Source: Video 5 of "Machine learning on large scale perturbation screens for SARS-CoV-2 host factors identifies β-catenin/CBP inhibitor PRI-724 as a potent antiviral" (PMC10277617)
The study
The authors use machine learning on published screens to predict human genes that SARS-CoV-2 depends on, then test PRI-724, a small molecule that disrupts the interaction between β-catenin and CBP, in infected cultured cells.

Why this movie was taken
It belongs to a set of six (Videos S1-S6) following infected cell layers with or without the compound. The cells are A549-AT, a human lung adenocarcinoma line stably expressing ACE2 and TMPRSS2. They were treated with 3 µM (high) or 1 µM (low) PRI-724, or with DMSO as control, just before infection with SARS-CoV-2 (B.1.617.2) or SARS-CoV-1 (Frankfurt-1) at MOI 0.1. The file carries no condition label; from the file order it is probably SARS-CoV-1 with 1 µM PRI-724, but virus and treatment are unsure. Single panel, label-free brightfield, no fluorescent marker, plate-reader imaging. Images were taken hourly for 48 h; printed times are hours post infection (hpi). No scale bar is visible in the frames supplied.

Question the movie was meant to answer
Does the appearance of the cell layer change during the 48 h after infection under this condition, and if so when and how?

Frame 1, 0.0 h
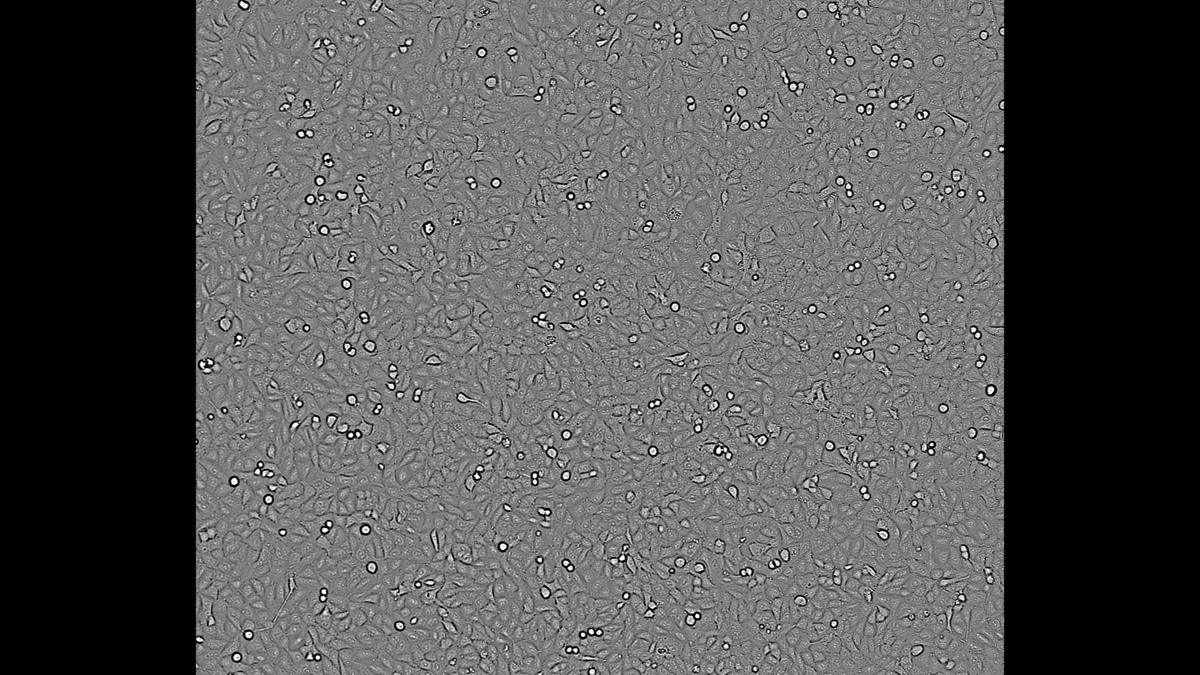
The A549-AT cells form a nearly confluent sheet of lung adenocarcinoma epithelium, engineered to carry the two surface proteins SARS coronaviruses use to get in. The viral spike binds ACE2, and TMPRSS2 cleaves spike so that the virus can fuse at the plasma membrane. From other work, the virus then replicates on remodelled ER membranes, and spike reaching the cell surface can fuse neighbouring cells into syncytia before they die. At MOI 0.1 only about a tenth of the cells should be infected at first, so any widespread damage would need further rounds of spread. PRI-724, if present here, blocks β-catenin from recruiting the coactivator CBP; the test is whether shifting host transcription this way keeps the sheet intact. It could also slow proliferation by itself.

At 0 h the layer looks healthy: most cells are flat, polygonal and well spread, with visible nuclei and close contacts. Scattered cells are round and refractile, and many sit in touching pairs, which suggests mitosis and newly separated daughters; single ones could also be loosely attached or dying. A few granular clusters are probably remnants of dead cells. Such early death cannot be viral, so these form the baseline. I see no obvious syncytia or large gaps.

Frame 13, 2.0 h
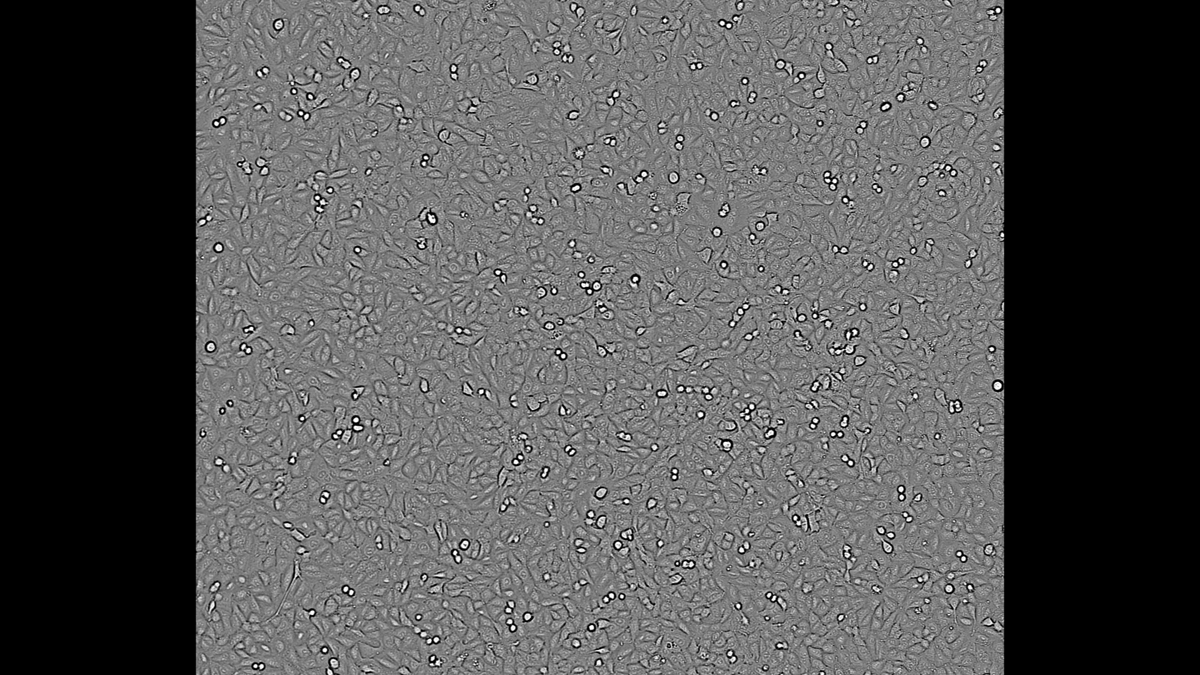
The sheet is still dividing, with no sign yet that the virus is harming it. Near the centre, several cells that were flat at 0 h had rounded up singly by 1 h, and by 2 h touching pairs of smaller round cells occupy nearly the same places. That sequence fits mitosis, with cells rounding at entry and splitting within about an hour, and it strengthens the earlier reading that many round cells are mitotic. Elsewhere, round cells have given way to flat sheet, probably as daughters respread, though hourly sampling prevents tracking every one.

Between these cells the layer stays closed, without obvious syncytia or spreading gaps. The granular clusters persist as scattered patches, probably old debris. In other work, coronaviruses at this stage are entering and beginning RNA translation and replication, usually before visible damage. Any PRI-724 present has not stopped mitosis, but cells already in late G2 could divide even if later transcription were altered.

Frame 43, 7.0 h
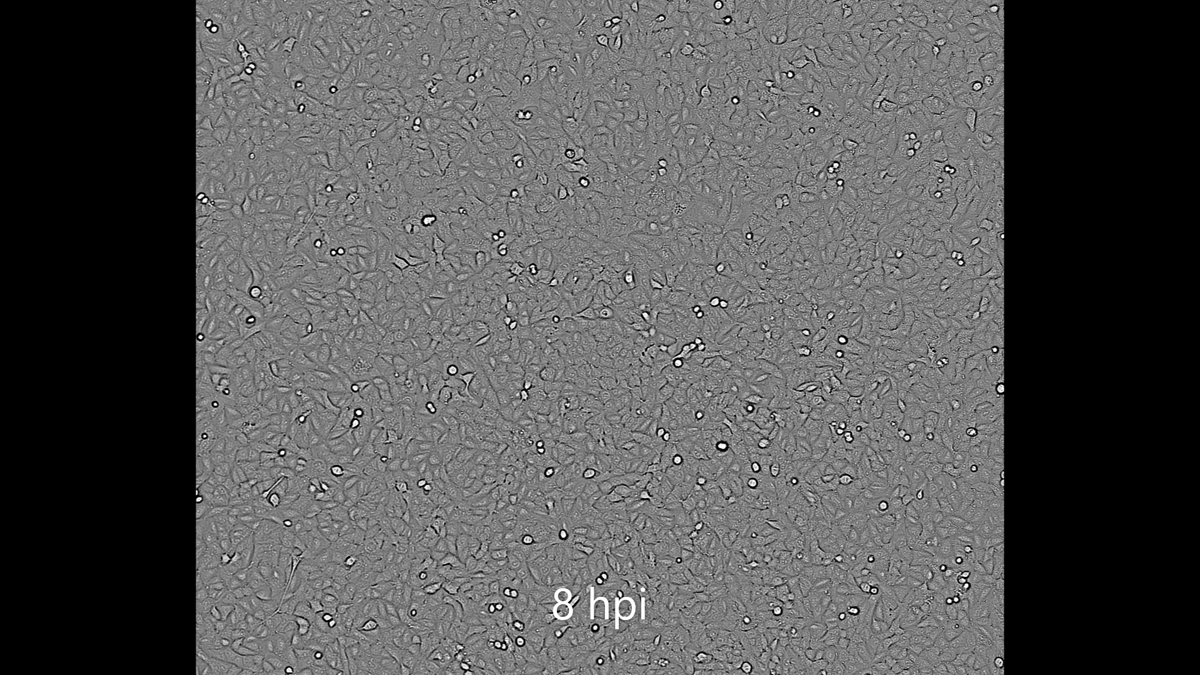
By 7 h, only about half as many A549-AT cells are rounded as at 2 h, while the sheet between them stays closed. Most of the decline comes before about 5 h, then the number levels off. The round cells are replaced by flat, joined cells rather than gaps, so most were probably daughters respreading after a burst of division. Touching pairs still appear, so division probably continues at a lower rate. Crowding or fading synchrony after plating could explain this, as could PRI-724 slowing cell-cycle entry; without the control I cannot separate them.

At least two cells stay rounded in nearly the same places throughout, too long for ordinary mitosis. They may be arrested, dying or poorly attached, so not every round cell is dividing.

I see no clear syncytia or spreading damage. In other work, coronaviruses can release their first progeny around this time, so an intact layer cannot yet distinguish protection from infection that is still visually silent.

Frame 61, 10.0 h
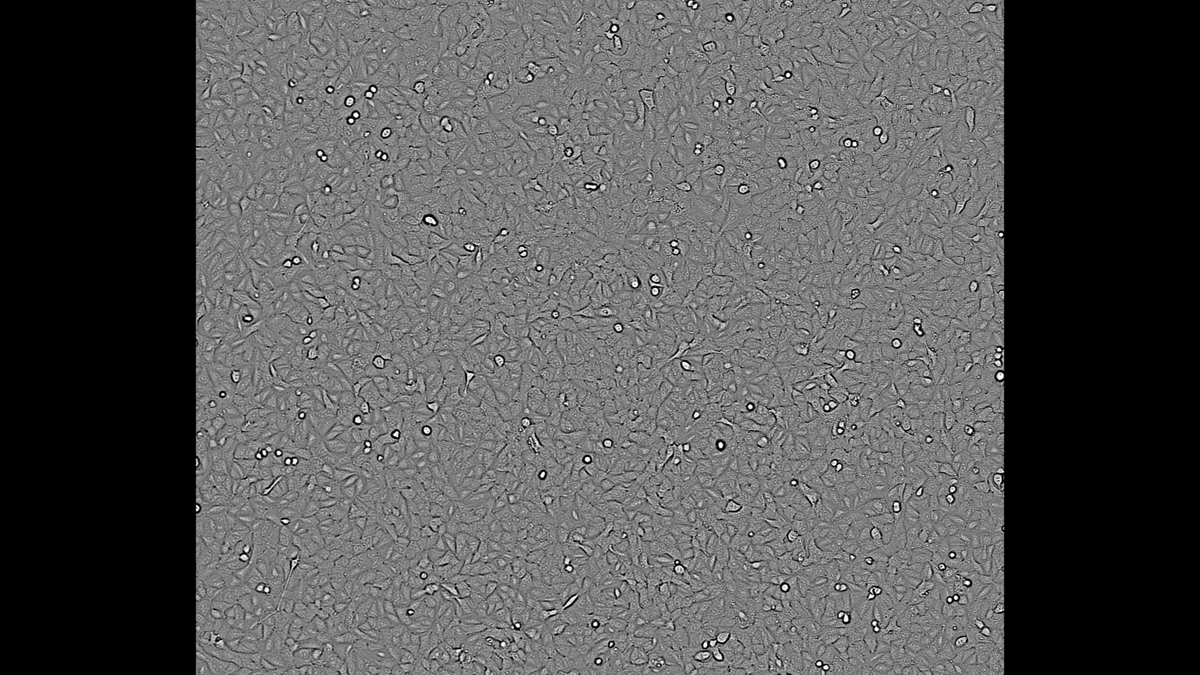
The A549-AT sheet keeps renewing itself, and infection has still not visibly damaged it. One round cell in the lower centre becomes a touching pair within an hour, and an hour later the pair has largely sunk back into the flat layer. That is the division and respreading inferred earlier. By 10 h, two new round cells stand nearby where the sheet had been flat, probably entering mitosis. Division therefore continues at roughly the same rate, so any PRI-724 present has not closed off mitotic entry.

At least four cells in this region stay rounded in place at every time point, more than I noted before. They neither divide nor respread, which fits arrested, dying or loosely attached cells, but they are scattered, with no spreading foci around them.

I see no obvious syncytia or widening gaps. Second-round infection could be starting invisibly, so this does not yet show protection.

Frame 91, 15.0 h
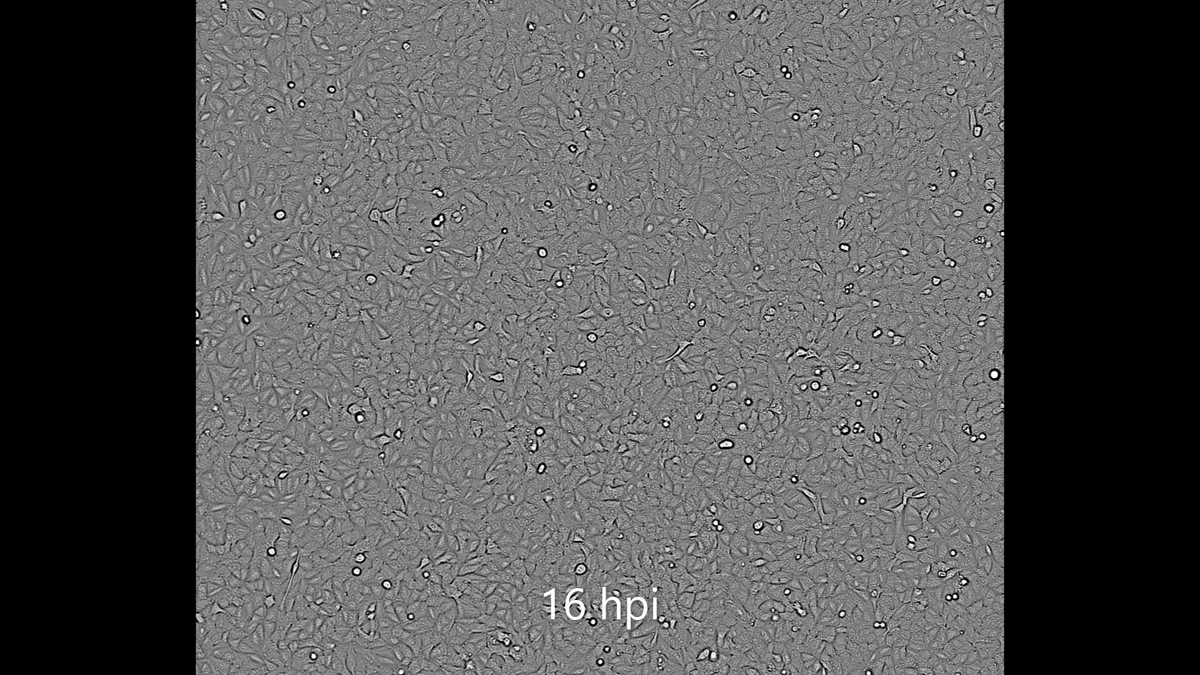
By 15 h the A549-AT sheet is still closed and still dividing, with no visible viral damage. One large round cell in the lower centre has dark banding across its interior, possibly a metaphase plate, though each cell is too small here to be sure. Across the whole sheet somewhat fewer cells are round at 15 h than at 12 h, which could reflect crowding, a slowing effect of PRI-724 or simple fluctuation.

Not every touching pair is a fresh division. Toward the lower right, several compact pairs and single round cells hold the same places from 12 to 15 h instead of respreading within an hour or two, as the earlier daughters did. About half of the round cells in that area persist this way, so they are more likely daughters that failed to respread, arrested cells or dying ones than a burst of mitosis. One large refractile cell likewise changes from round to oval and turns in place over five hours, probably failing mitosis or dying.

In other work, second-round infection is plausible by now, yet I see no clear syncytia or widening gaps. Infection may be suppressed, sparse or still visually silent.

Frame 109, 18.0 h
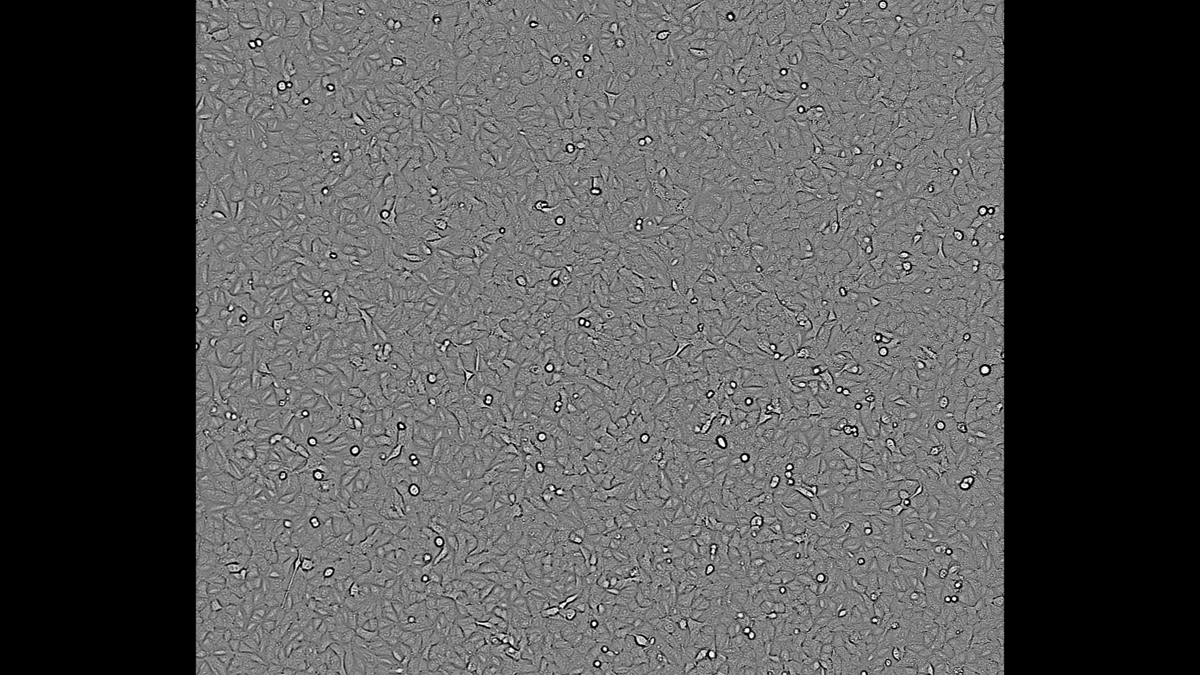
The A549-AT sheet shows a modest new rise in rounding by 18 h, still without losing its continuity. About a quarter more round cells and touching pairs are scattered across the field from 16 h than at 15 h, so the earlier decline was a fluctuation, not a lasting slowdown from crowding or PRI-724. The large round cell with dark internal banding is no longer round at 16 h, as expected if it divided and its daughters flattened.

A newer feature is right of centre. Two compact groups of about three or four round bodies appear at 16 h, then become bright, elongated, ragged-edged cells by 17–18 h. They could be neighbours dividing together, or one multinucleate cell dividing into several daughters. The latter might reflect spike-driven fusion, but cancer cells also divide abnormally without virus, and partial retraction or blebbing is possible too.

The oval refractile cell still turns without respreading. No gaps spread from any of these sites, so viral damage is not established.

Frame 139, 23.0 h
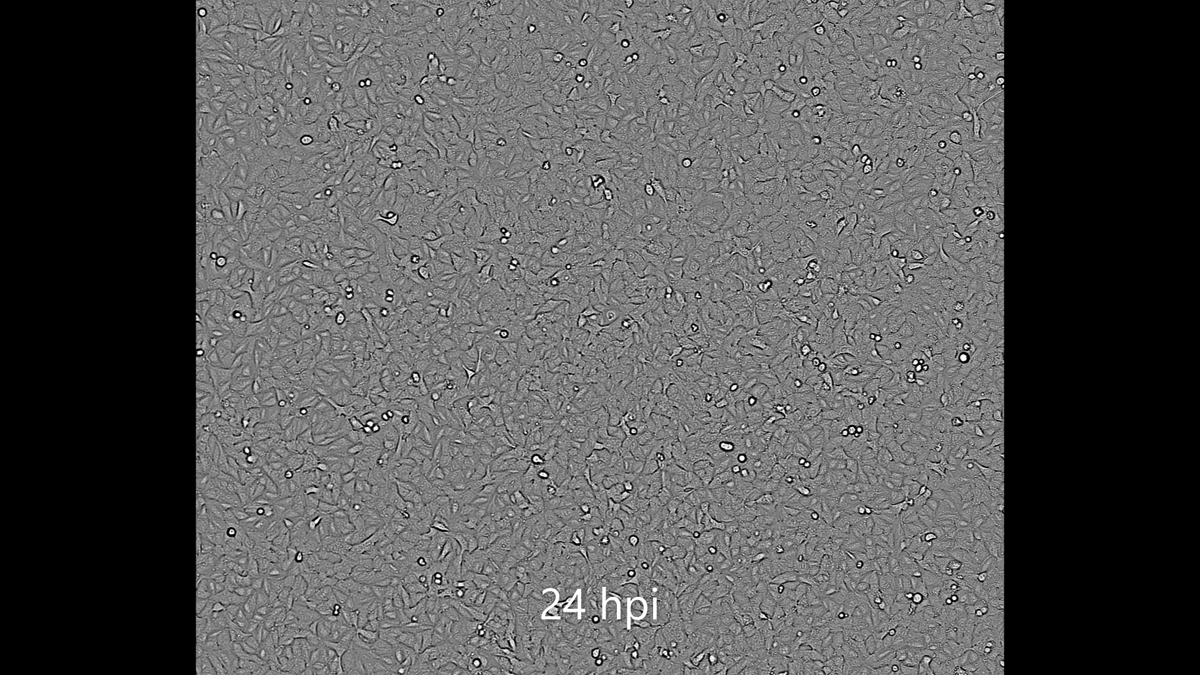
By 23 h the A549-AT sheet is still dividing and closing over after most divisions, but round cells that do not respread are building up among the dividing ones. One large round cell left of centre at 19 h is a touching pair at 20 h and has flattened by 21 h, an ordinary mitosis. Right of centre, a rosette of about four or five bright cells stands out at 21 h and has sunk into the sheet by 23 h, so it was probably neighbouring or multipolar divisions. By contrast, only about half of all round cells now leave their place within an hour, whereas most did in the first two hours. Any PRI-724 present has not stopped mitosis, but some daughters are probably arresting, dying or failing to reattach.

The bright, ragged groups right of centre have largely blended back into the flat layer, which weakens my earlier suggestion of retraction or blebbing. New clusters of three or more round cells now lie toward the right and left; their fate will help separate division from early injury.

The oval cell still turns without dividing, and a second in the lower centre does likewise. In other work, permissive layers can show damage around this time, but without the control I cannot call this protection.

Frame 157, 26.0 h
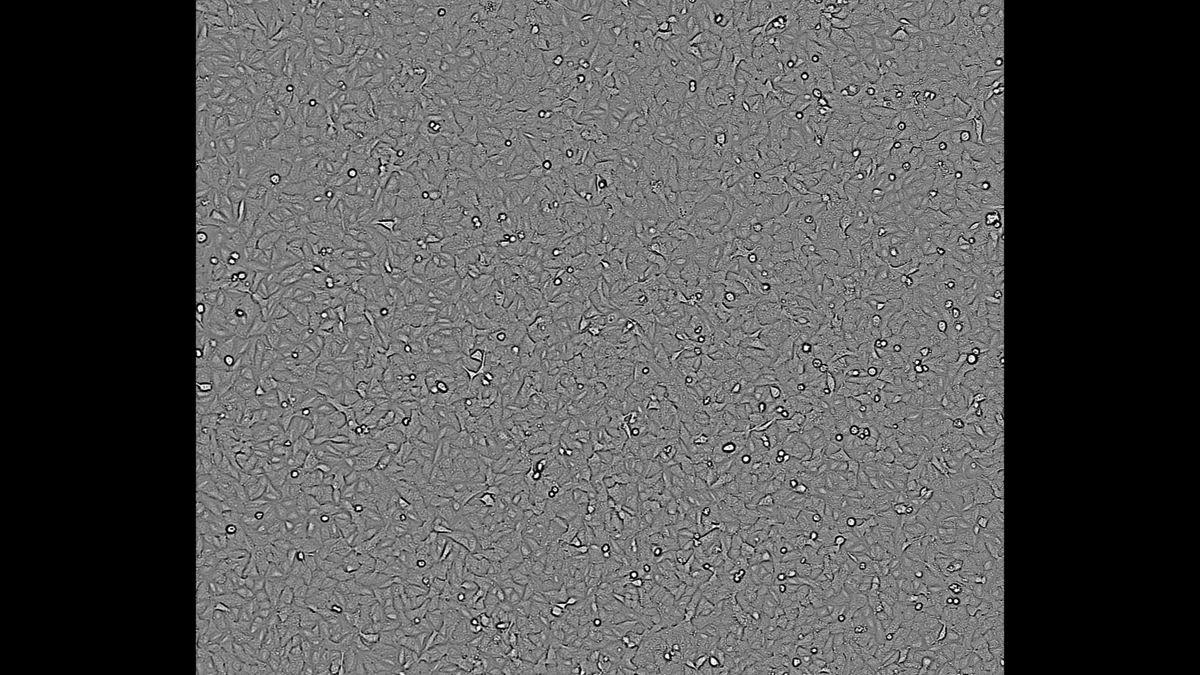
The A549-AT sheet is still dividing, but near the lower edge it may now be forming its first syncytium. By 26 h the outlines between several neighbouring cells there have faded, leaving one flat, finely granular area with a scalloped border and many small round bodies inside, as expected if spike has joined their cytoplasm. It is small, and crowded flat cells could look similar, so I hold this loosely.

Elsewhere even disorderly events resolve. In the lower centre, two cells that were flat at 23 h round into large, bright spheres by 24 h; a ragged, partly spread group occupies the area at 25 h and has mostly merged into the sheet by 26 h. This fits adjacent mitoses, and favours neighbouring divisions as the explanation for the ragged groups at 17–18 h.

Small round cells are accumulating faster, by about 30% in three hours, and most keep their place from one hour to the next. The left cluster from 23 h has largely flattened, but the right one persists, as do the oval cell and a round neighbour. Arrest, death or loose attachment is likelier for these than mitosis; they are scattered rather than gathered round the granular patch, so viral spread need not be the cause.

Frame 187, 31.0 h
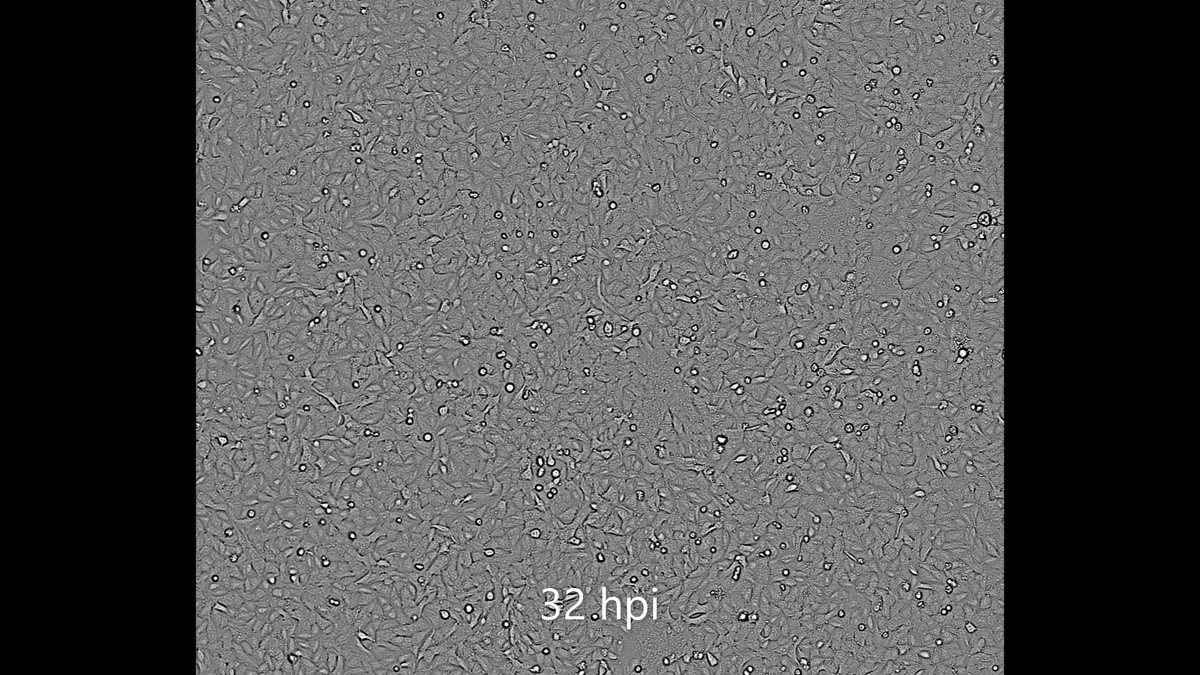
The A549-AT sheet is now probably forming syncytia at several sites, a change that looks viral rather than mitotic. The granular area near the lower edge enlarges steadily from 27 h. By about 28–29 h, a patch right of and below the centre has also lost its cell outlines and become flat and finely granular. It widens through 31 h, and similar patches develop toward the upper right.

Unlike the mitotic clusters, these areas grow and do not regain borders. Spike on infected cells probably binds ACE2 on neighbours, with TMPRSS2 activating fusion, so each patch takes in adjacent cells. Thinly spread giant cells or cell loss could look similar without a membrane or nuclear marker, but the patches do not look like clean, bare gaps.

Elsewhere the layer is mostly continuous, and some cells still divide, while small round cells keep accumulating: about two thirds of them now stay in place from one hour to the next, too long for many to be in mitosis. They lie throughout the joined sheet, so arrest or death unrelated to fusion is plausible. Any PRI-724 present has probably not fully prevented infection, though whether it slowed it needs the control.

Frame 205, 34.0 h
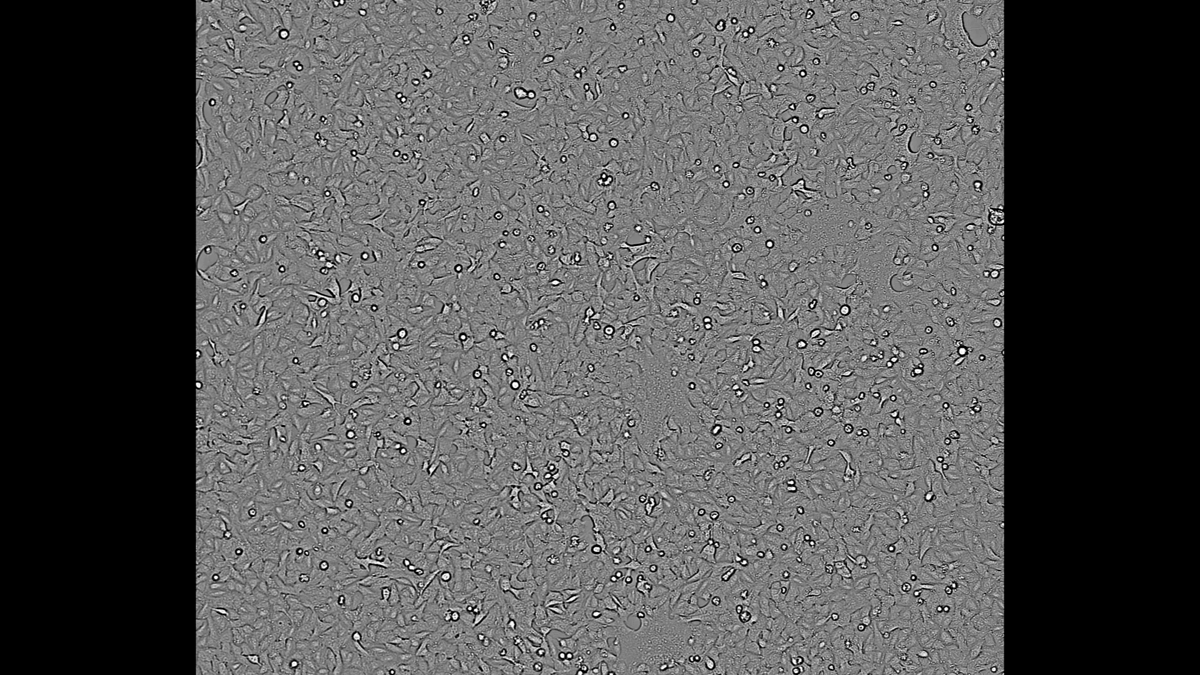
The probable syncytia are still enlarging, and the sheet is starting to open beside some of them. The lower-edge patch widens each hour into a borderless area with small round bodies massed in its middle and a smoother margin. That fits a giant cell gathering its nuclei and organelles centrally, though the bodies could be nucleoli or vacuoles. The patch near the centre also lengthens, and neither regains cell borders.

Newer are smooth, curved edges around featureless areas: one at the right from about 32 h, then others by 33–34 h in the upper right corner, along the left margin and beside the lower patch. Their concave shape suggests that tension is pulling the sheet apart, perhaps as fused cells contract or weaken at their contacts. Thin syncytial margins could look similar, so these may not all be bare.

Small round cells have become about a quarter to a third more numerous since 31 h, and most stay where they are, so they mark arrested, dying or loosely attached cells more than division, though a few still split and flatten. They are scattered through intact sheet, whereas the openings are patchy, as expected if fusion spreads mainly between neighbours.

